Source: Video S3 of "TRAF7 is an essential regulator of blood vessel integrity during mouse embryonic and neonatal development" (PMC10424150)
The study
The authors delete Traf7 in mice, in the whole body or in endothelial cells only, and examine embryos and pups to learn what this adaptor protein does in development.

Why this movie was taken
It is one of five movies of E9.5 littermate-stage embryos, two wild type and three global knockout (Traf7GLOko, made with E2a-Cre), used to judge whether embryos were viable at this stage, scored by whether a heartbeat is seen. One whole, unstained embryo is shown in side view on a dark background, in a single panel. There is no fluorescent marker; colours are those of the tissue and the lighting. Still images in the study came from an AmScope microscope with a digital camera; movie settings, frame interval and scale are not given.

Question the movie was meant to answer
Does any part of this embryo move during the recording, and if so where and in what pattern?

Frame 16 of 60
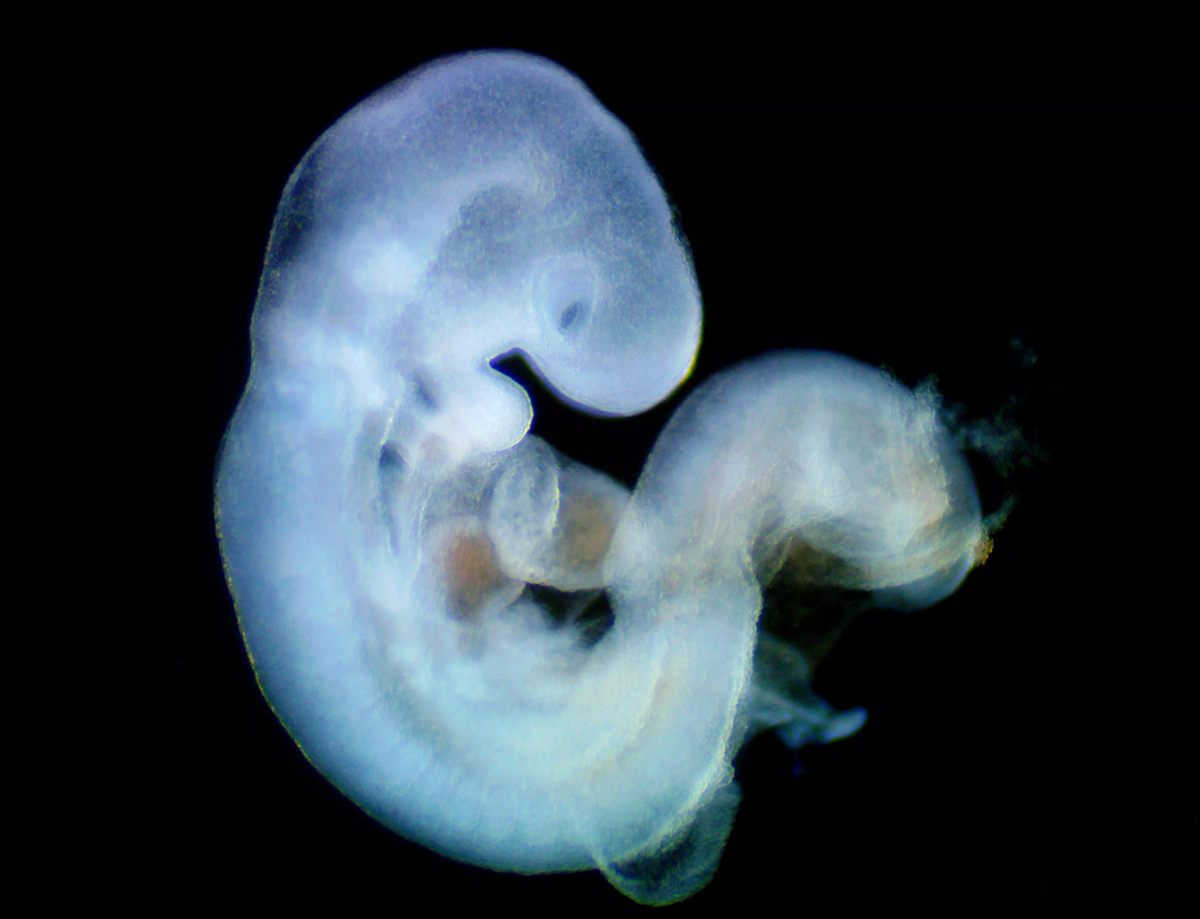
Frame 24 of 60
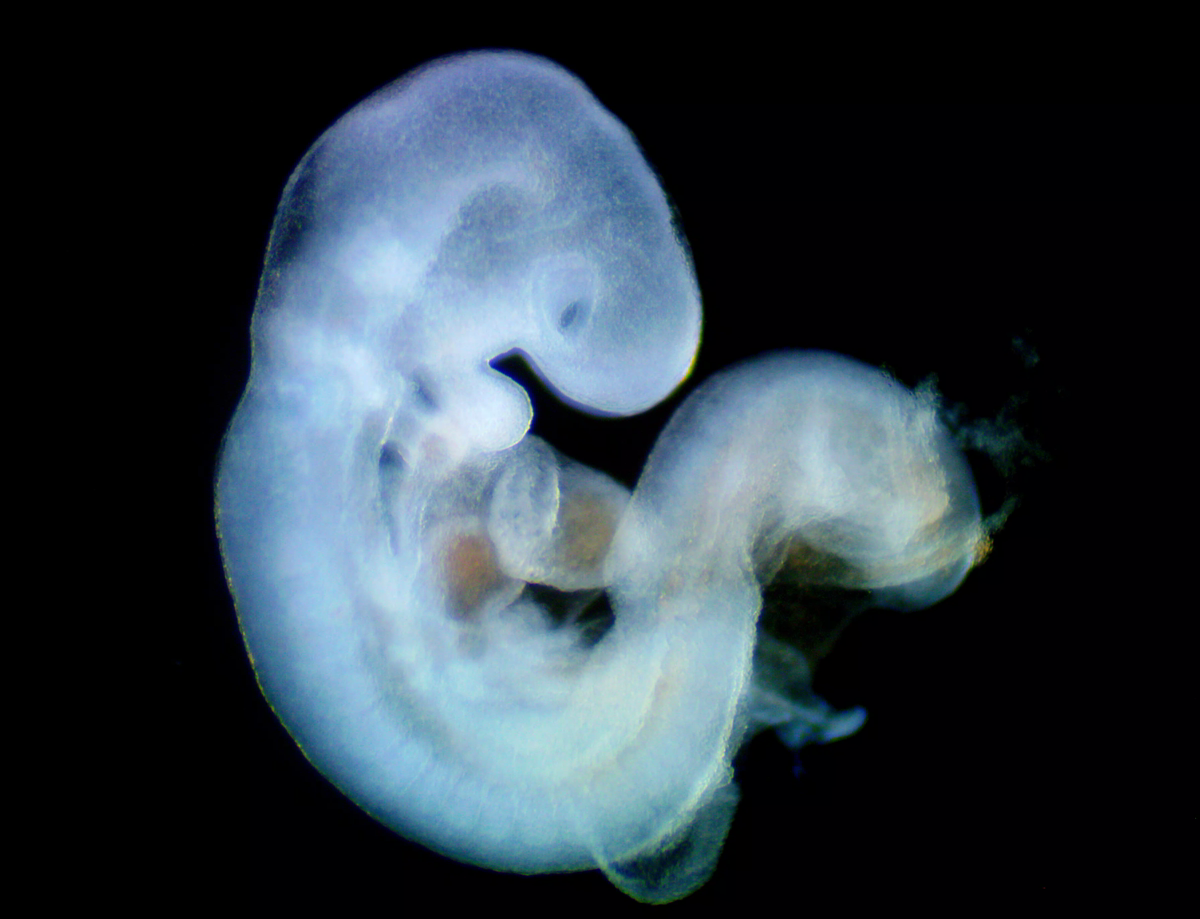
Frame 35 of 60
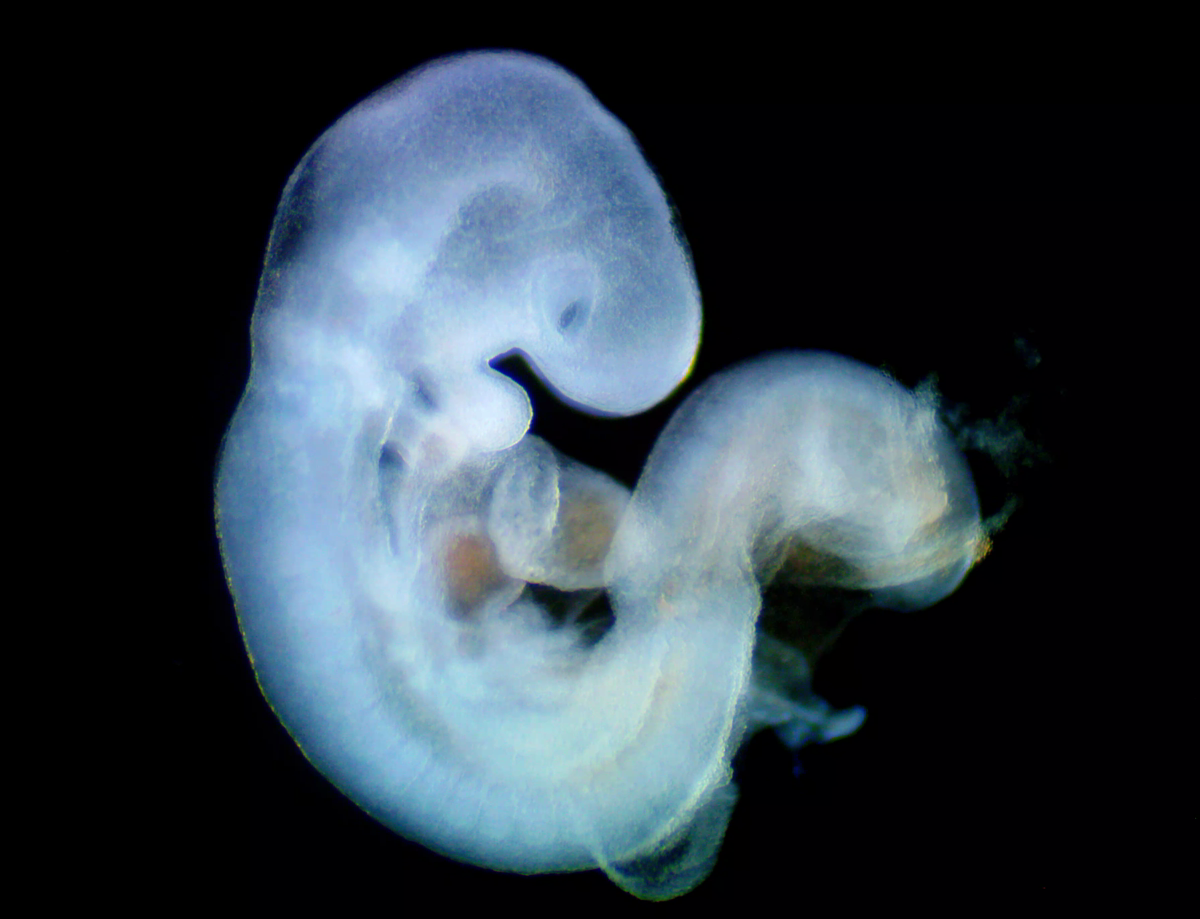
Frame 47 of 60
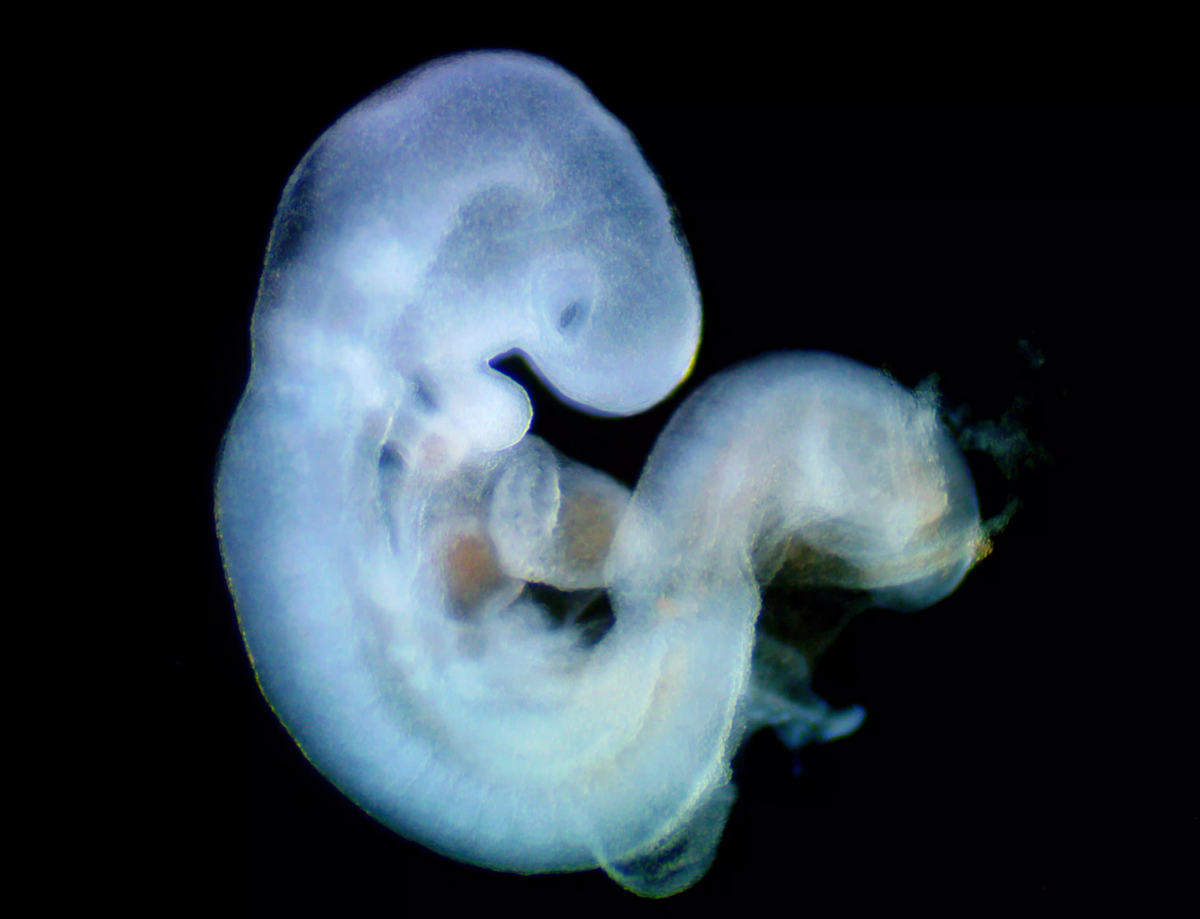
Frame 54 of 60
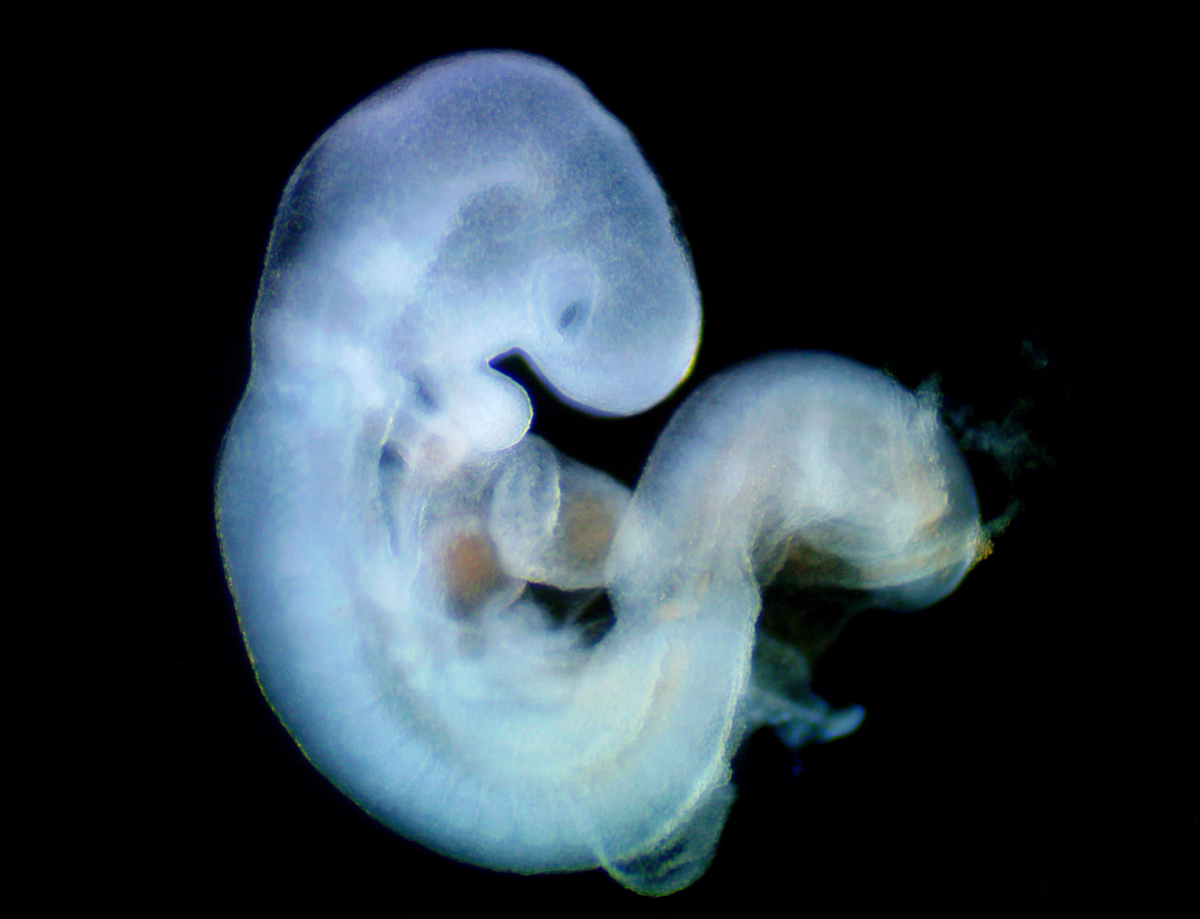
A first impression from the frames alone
Blood moves along a hairpin path: toward the trunk, sideways, then back toward the tail. The frames show a faint tail-side blood patch around frames 14-24, then a stronger patch nearer the trunk by 35-47. From about frame 49 that patch flattens sideways, and a new streak lengthens back toward the tail by 54-60. Tail-side loss followed by gain farther on suggests that a packet of red cells is being carried, not that tissue is staining in place. The return limb is hard to explain by seepage, which should spread without turning back. Inference: red cells may be rounding a vascular loop, perhaps an artery-to-vein turn near the hindlimb level or the umbilical vessels. If so, this is the only hint of transport outside the heart. The apparent speed is far below the beat, and no step is seen with each beat. Nearly stalled flow, draining after the yolk sac was cut, is possible.

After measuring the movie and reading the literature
Red cells creep around a bend in embryo
In one of five movies of beating mouse embryos, a small packet of red blood cells slides slowly down one side of a hairpin-shaped path and turns sideways while blood on the other side moves back up; the cause of the slowness was not tested.

Several things could not be tested here. The movie has no vessel marker, frame interval or genotype label, and no embryo was filmed in an intact yolk sac. The vessel and the cause of the slow movement are therefore inferred.

What is seen, in 1 of 5 movies, is clear. A small red patch in the tail-side tissue slides toward the trunk, is strongest near frame 45, then flattens sideways into a bend, while a second streak lengthens back toward the tail side. Redness along this U-shaped line forms a diagonal band. Upstream loss is about equal to downstream gain. Mean speed is about 1 pixel per frame, and the direction test is strongly one-sided. Tissue shift is under half a pixel, and a neighbouring line shows no band. This is blood being carried, not staining, drift or lighting.

The return limb is less simple than first described. Blood there moves away from the bend, but it brightens while the packet is only partway through the turn, so it is not simply the same packet arriving. A faint earlier streak there was not established: two tests disagree. Either a column of blood with uneven red-cell density is pushed round one loop, or two neighbouring vessels flow in opposite directions. I favour one loop only slightly. A turn near the umbilical vessels is plausible, since several arteries meet at the base of the allantois.

The heart beats 16 times in 60 frames. Whether the packet steps with each beat is unresolved. On a rough scale blood advances under 20 micrometres per beat, whereas cultured embryos of this age have robust flow. The likely reason is the preparation: embryo removed from its membranes and visibly torn. This was not tested.

No other movie shows a hairpin (0 of 4). Creeping blood is probable in a tail vessel of mmc8, knockout #3 by order, though tissue shift there was not measured locally. It was not found on the caudal paths of either wild type or of knockout #2. That is 2 of 3 against 0 of 2, too few and too uncontrolled to be a phenotype.

The source paper uses these movies only to record a heartbeat. The passages read, Figs 1 and 2 and the supplement text do not mention blood movement. Slow circulation despite a beating heart is known in other mutants. The finding is real and apparently unreported, but of an ordinary kind.

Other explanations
1. Two vessels crossing in projection with opposite flow: 35-40%. For: return limb brightens before the packet has passed the turn. Against: faint U joins the limbs; loss and gain balance across both. This is one of the first reader's refuting conditions and is not excluded. 2. Seepage of free blood between membranes: 10%. For: torn tissue and free clumps nearby. Against: narrow path, turn, upstream loss. 3. Tissue drift or focus revealing patches in turn: 3%. Against: shift at most 0.44 px while the packet centroid moves about 60 px; out-of-plane movement was not measured directly. 4. Lighting, compression or frame repetition: under 2%. 5. Knockout-specific sluggish circulation as a contributing cause: about 10%. For: creeping blood in 2 of 3 movies that file order gives as knockout, 0 of 2 wild type. Against: knockout #2 negative, dissection uncontrolled, and fast evenly mixed blood would show no contrast, so the wild-type negatives say little.

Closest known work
Nearest opened: PMC4138559 (opened in passages), review with Doppler OCT and confocal tracking of red cells in cultured E8.5-9.5 mouse embryos, robust flow, opposite directions in different vessels. Same: red-cell transport in vessels at this stage. Differs: cultured embryos with good flow. PMC11137303 (opened in passages), review citing slow, delayed circulation with limited oscillatory erythroblast movement in Mlc2a mutants, slowed flow in Foxo1 endothelial mutants, and the vessel of confluence where umbilical, omphalomesenteric and dorsal aortic vessels meet. Same: sluggish flow despite a heartbeat and a possible setting. Differs: no Traf7, no hairpin packet. Left as new: only this instance, a creeping packet on a U-shaped path in an explanted embryo inferred to be a Traf7 knockout. Not opened, abstracts only: PMC4222490 (Klf2/Klf4 double mutants, vessel breaks at E9.5) and PMC2664803 (bright-field video of blood in fish embryos).

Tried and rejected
The claim that this is the only transport outside the heart is doubtful: near (431,461) redness rises 0.079 to 0.156 and near (470,609) it falls 0.063 to -0.016; neither was tracked as a front. Redness also changes slowly at (740,405) in mmc5 and (590,545) in mmc7, not tracked; these could be edges or blood. Beat-locked steps: unresolved, and sensitivity was not proved on a known pulsatile vessel. A check velocity permutation gave nan values and is not used; a check best speeds sit near the search limit; the zero-speed ratio on the first line of a check is a numerical artefact. A check gave -0.4 px/frame for the return limb in frames 1-32, against my reading of an earlier outward streak, which I therefore drop as evidence. Shuffle p values treat frames as exchangeable, ignore slow drift and are uncorrected for hand-drawn paths.

